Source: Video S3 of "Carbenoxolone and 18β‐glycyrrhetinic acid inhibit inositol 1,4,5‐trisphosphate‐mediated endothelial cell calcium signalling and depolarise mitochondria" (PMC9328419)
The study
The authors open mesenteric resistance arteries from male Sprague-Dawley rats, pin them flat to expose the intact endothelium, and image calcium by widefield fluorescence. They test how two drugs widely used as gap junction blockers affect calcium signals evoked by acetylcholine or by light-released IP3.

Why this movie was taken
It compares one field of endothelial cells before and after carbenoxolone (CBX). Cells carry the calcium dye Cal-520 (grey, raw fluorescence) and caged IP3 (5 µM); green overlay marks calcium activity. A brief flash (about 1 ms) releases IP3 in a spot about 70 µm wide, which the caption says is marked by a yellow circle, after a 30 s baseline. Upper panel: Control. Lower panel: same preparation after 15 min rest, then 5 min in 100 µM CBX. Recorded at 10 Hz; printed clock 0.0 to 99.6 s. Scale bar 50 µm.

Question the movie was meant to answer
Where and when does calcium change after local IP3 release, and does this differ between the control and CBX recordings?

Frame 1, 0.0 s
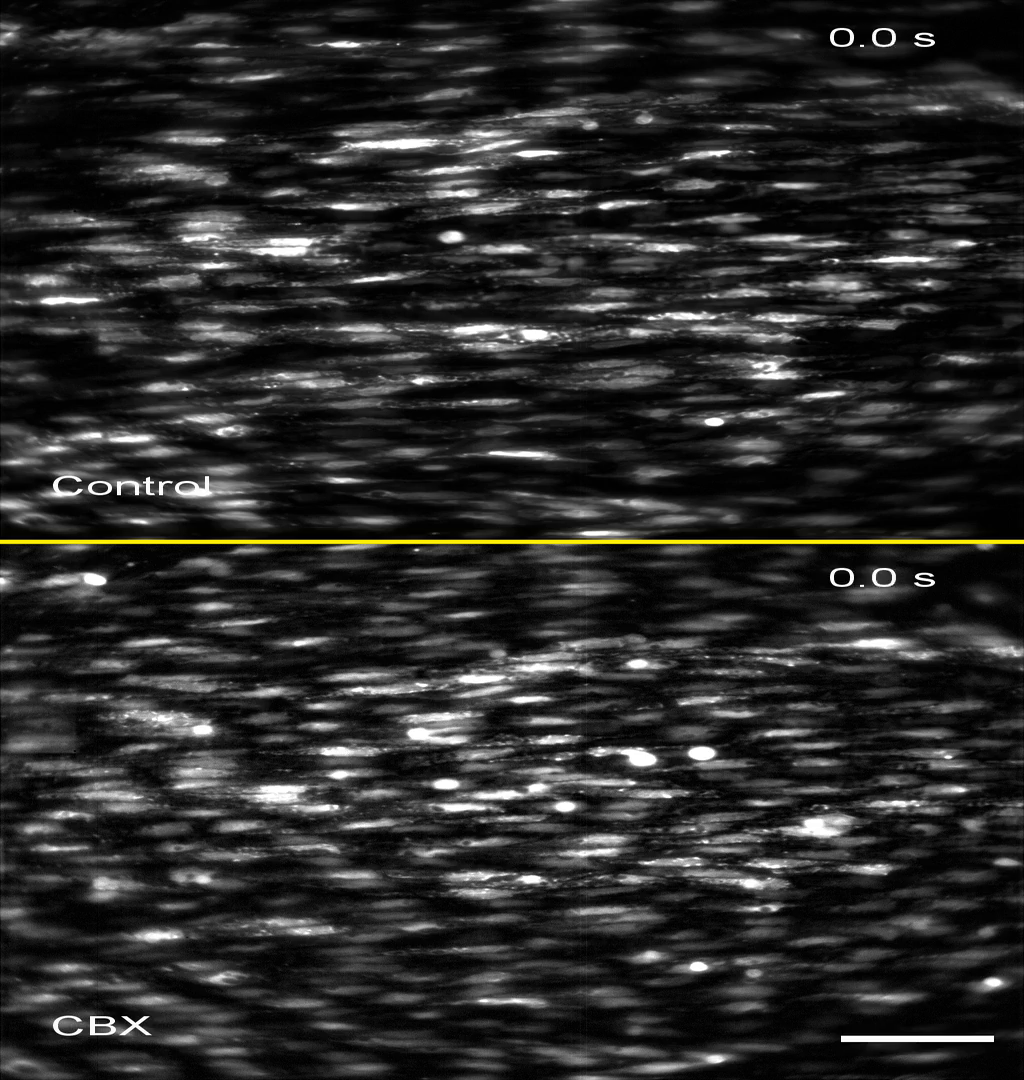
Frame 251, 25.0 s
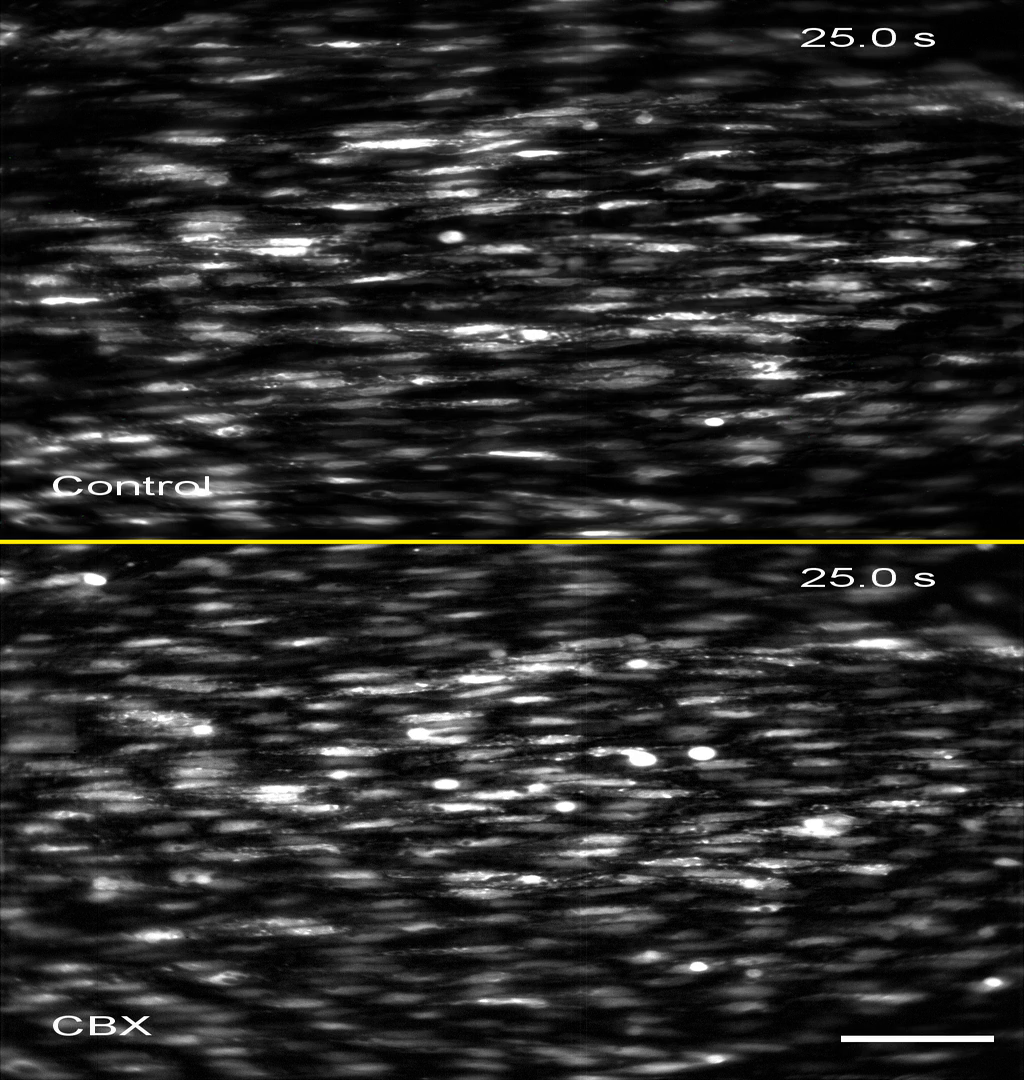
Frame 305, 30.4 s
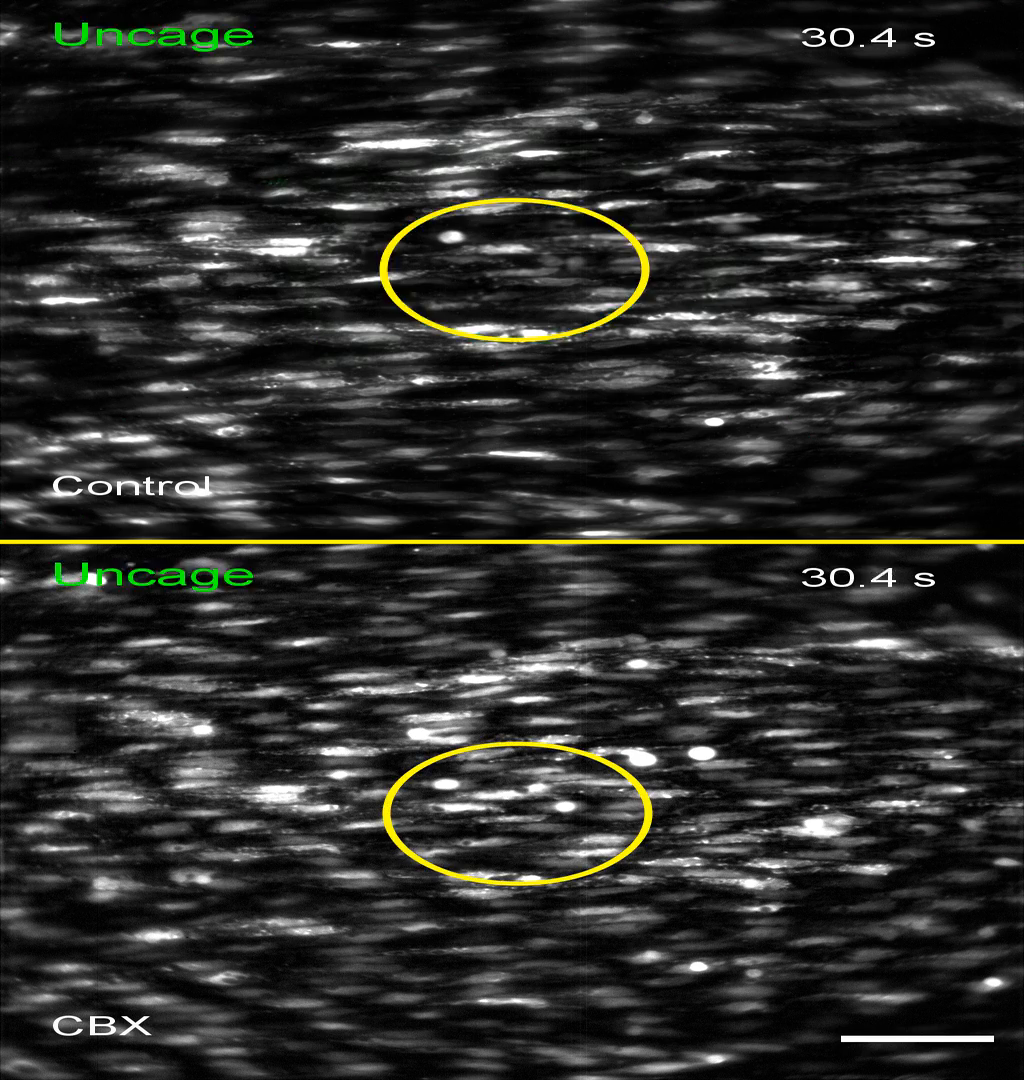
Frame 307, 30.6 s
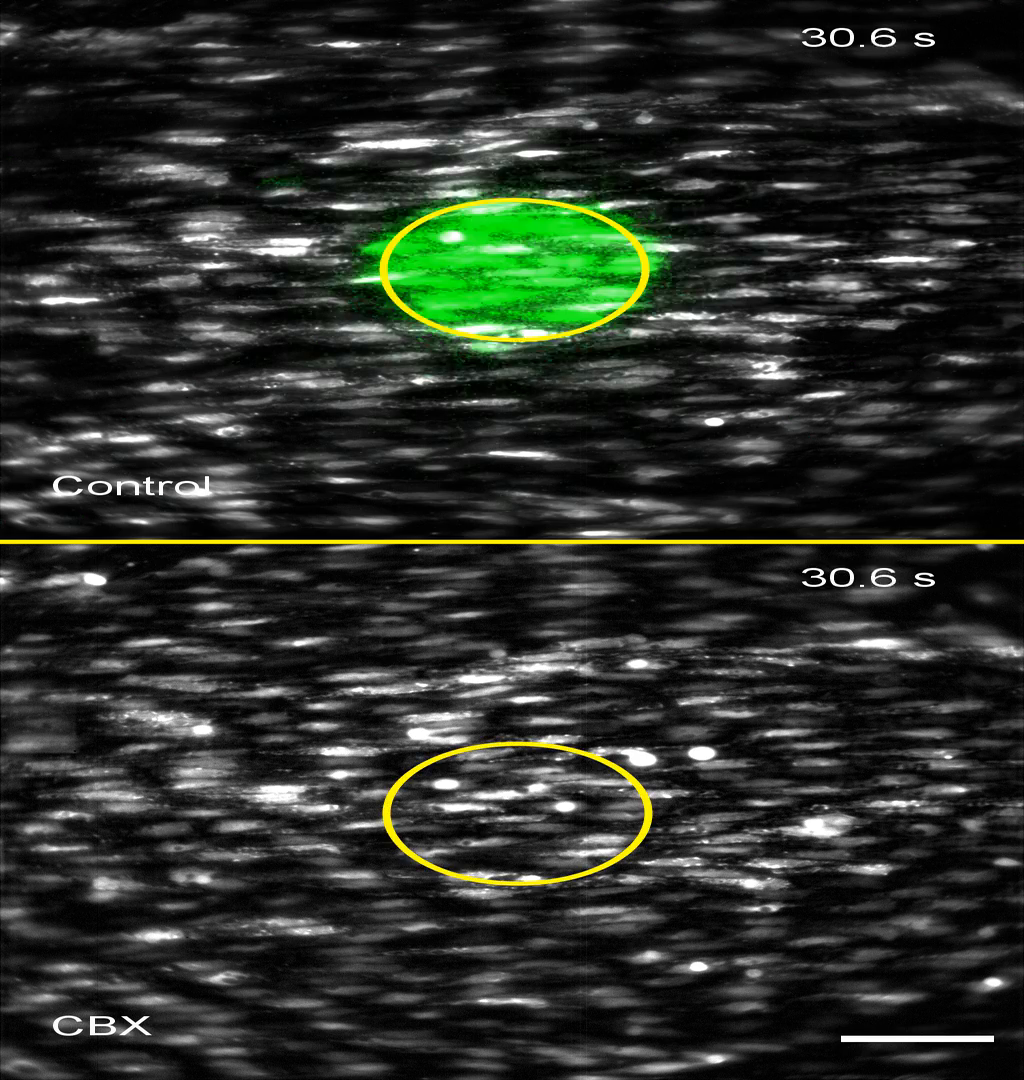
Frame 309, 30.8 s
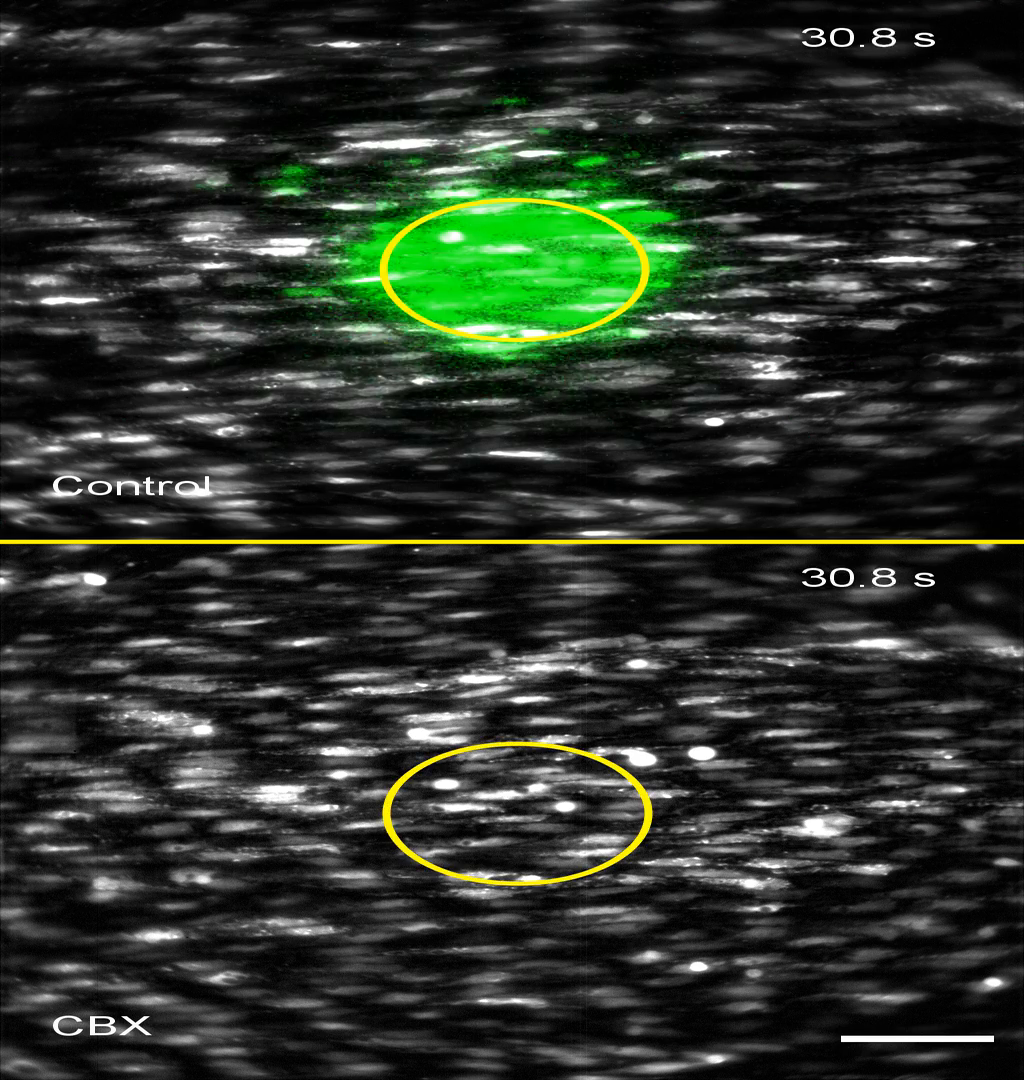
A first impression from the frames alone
Bright rounded bodies gather around the previously flashed cells, and some stay in place between recordings. Frames: of the compact bright bodies that are more numerous in the CBX image, several lie within the spot or beside its edge. At least one in the spot and two beyond it seem to have counterparts at the same positions in control, so these are probably attached rather than floating. Inference: the new ones could be endothelial cells rounding up or overloaded with calcium after the first flash, adherent blood cells, or a CBX effect. Clustering at the flash site would favour light injury, which would also fit the control core's failure to recover. The focus may simply be best there, and the background images are stills.

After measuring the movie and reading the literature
New bright round bodies, not tied to flash
In one artery, more bright round cell-sized bodies were visible after carbenoxolone than before, but only 2 of 13 new ones lay inside the spot that had been flashed, about what chance gives, so neither light damage nor a drug effect is shown.

The first reader saw bright rounded bodies in the CBX image, gathering where cells had been flashed. What fails is the gathering: 2 of 13 new bodies lie inside the spot, against about one expected, and one of those two has a dim round counterpart in control. There is an excess within 74 um (5 against 2.3; lowest uncorrected P 0.03), but it fades once sharper parts of the field are given more weight (P 0.12-0.32). No new body appears inside the spot in either other flashed movie, S2 or S4, although each has one just beyond it. An artery with neither flash nor drug (S1) already carries about 30 bodies, all persisting. One field cannot exclude light injury, but nothing requires it.

What holds is that more bodies are visible: 6 in control and 22 after CBX with one detector, 7 and 10 with a stricter one. Of the 22, 9 have some counterpart in control. The CBX panel is displayed brighter, and in S2 the second panel is dimmer and its count falls, so part of the rise may be display. Staying in place also holds: 5 of 6 control bodies match after registration, four of them checked by eye. They are therefore probably attached.

What they are is untested. Of 15 pairs examined, 3 sit over places dark in control, which suggests arrival or loading of an unseen cell; several others have dim round counterparts and seem to have brightened or come into focus. The likeliest account is a mixture of loose or blood cells of the kind common on opened arteries. CBX may contribute: Fig S1C shows new compact green bodies, mostly without propidium iodide, and the text mentions raised resting calcium in some cells after longer exposure. But drug, time, focus and scaling change together, whether Fig S1C had been flashed is not stated, and S4 shows no consistent rise with 18bGA.

Two cautions. The grey layer is a still, so there is one image per condition. And Fig 4a prints this field with a raw image labelled CBX that closely resembles Control and lacks the new bodies. It may be another recording or a reused background; only original files would tell.

The nearest paper opened is the source itself. What is left as new is an unreported, unexplained detail of one field. The tests needed are vehicle and CBX without flash, a leukocyte marker, propidium iodide, and continuous unscaled imaging.

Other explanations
1. Focus, contrast or display scaling alone, about 25%. For: counts follow display brightness in S3 and S2, dim counterparts, stills. Against: 3 of 15 examined lie over dark control sites, though focus could hide a faint cell.
2. CBX-induced calcium overload or rounding, about 20%. For: the paper says exposure beyond about 10 min irreversibly raised resting calcium in some cells, data not shown; Fig S1C shows new compact green bodies in CBX. Against: PI counts reported not to rise; exposure here was 5 min by the caption; three dark sites had no visible cell to round up; S4 does not clearly repeat it with 18bGA.
3. Light injury from the first flash, about 5%. For: the uncorrected excess within 74 um (P=0.03-0.12 by area). Against: focus-weighted P 0.12-0.36; none inside the spot in S2 or S4; this group reports that identical flashes without cage evoke no calcium response, which does not exclude delayed injury.

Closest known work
PMC9328419 (source, opened by passages and figures) is nearest: same preparation and drug, PI counts and unshown calcium rise. Left over as new: only the unreported round bodies in one field, cause unknown.
PMC6341391 (opened by passages): same group, caged IP3 photolysis in rat mesenteric endothelium; flash without cage gives no calcium response; no passage on round bodies found.
PMC6240113 (opened by passages): CBX 30 uM damages endomembranes in keratinocytes while viability looks normal; other cells, hours not minutes.
PMC13738708 (only abstract available): deliberate laser injury of endothelium, CBX used; not uncaging.
PMC4109672, PMC5522438: search listing only, not opened.

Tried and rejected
Clustering test at three thresholds and three radii, by area and focus-weighted: no robust excess. Strict-roundness detector missed saturated bodies merging with neighbours, so a looser one was used; both counts are given. Time tracking was impossible on stills. Global registration was replaced by smooth local flow. Searches on CBX with rounding or leukocytes, cytotoxicity, round cells in en face arteries and photolysis injury found no match.

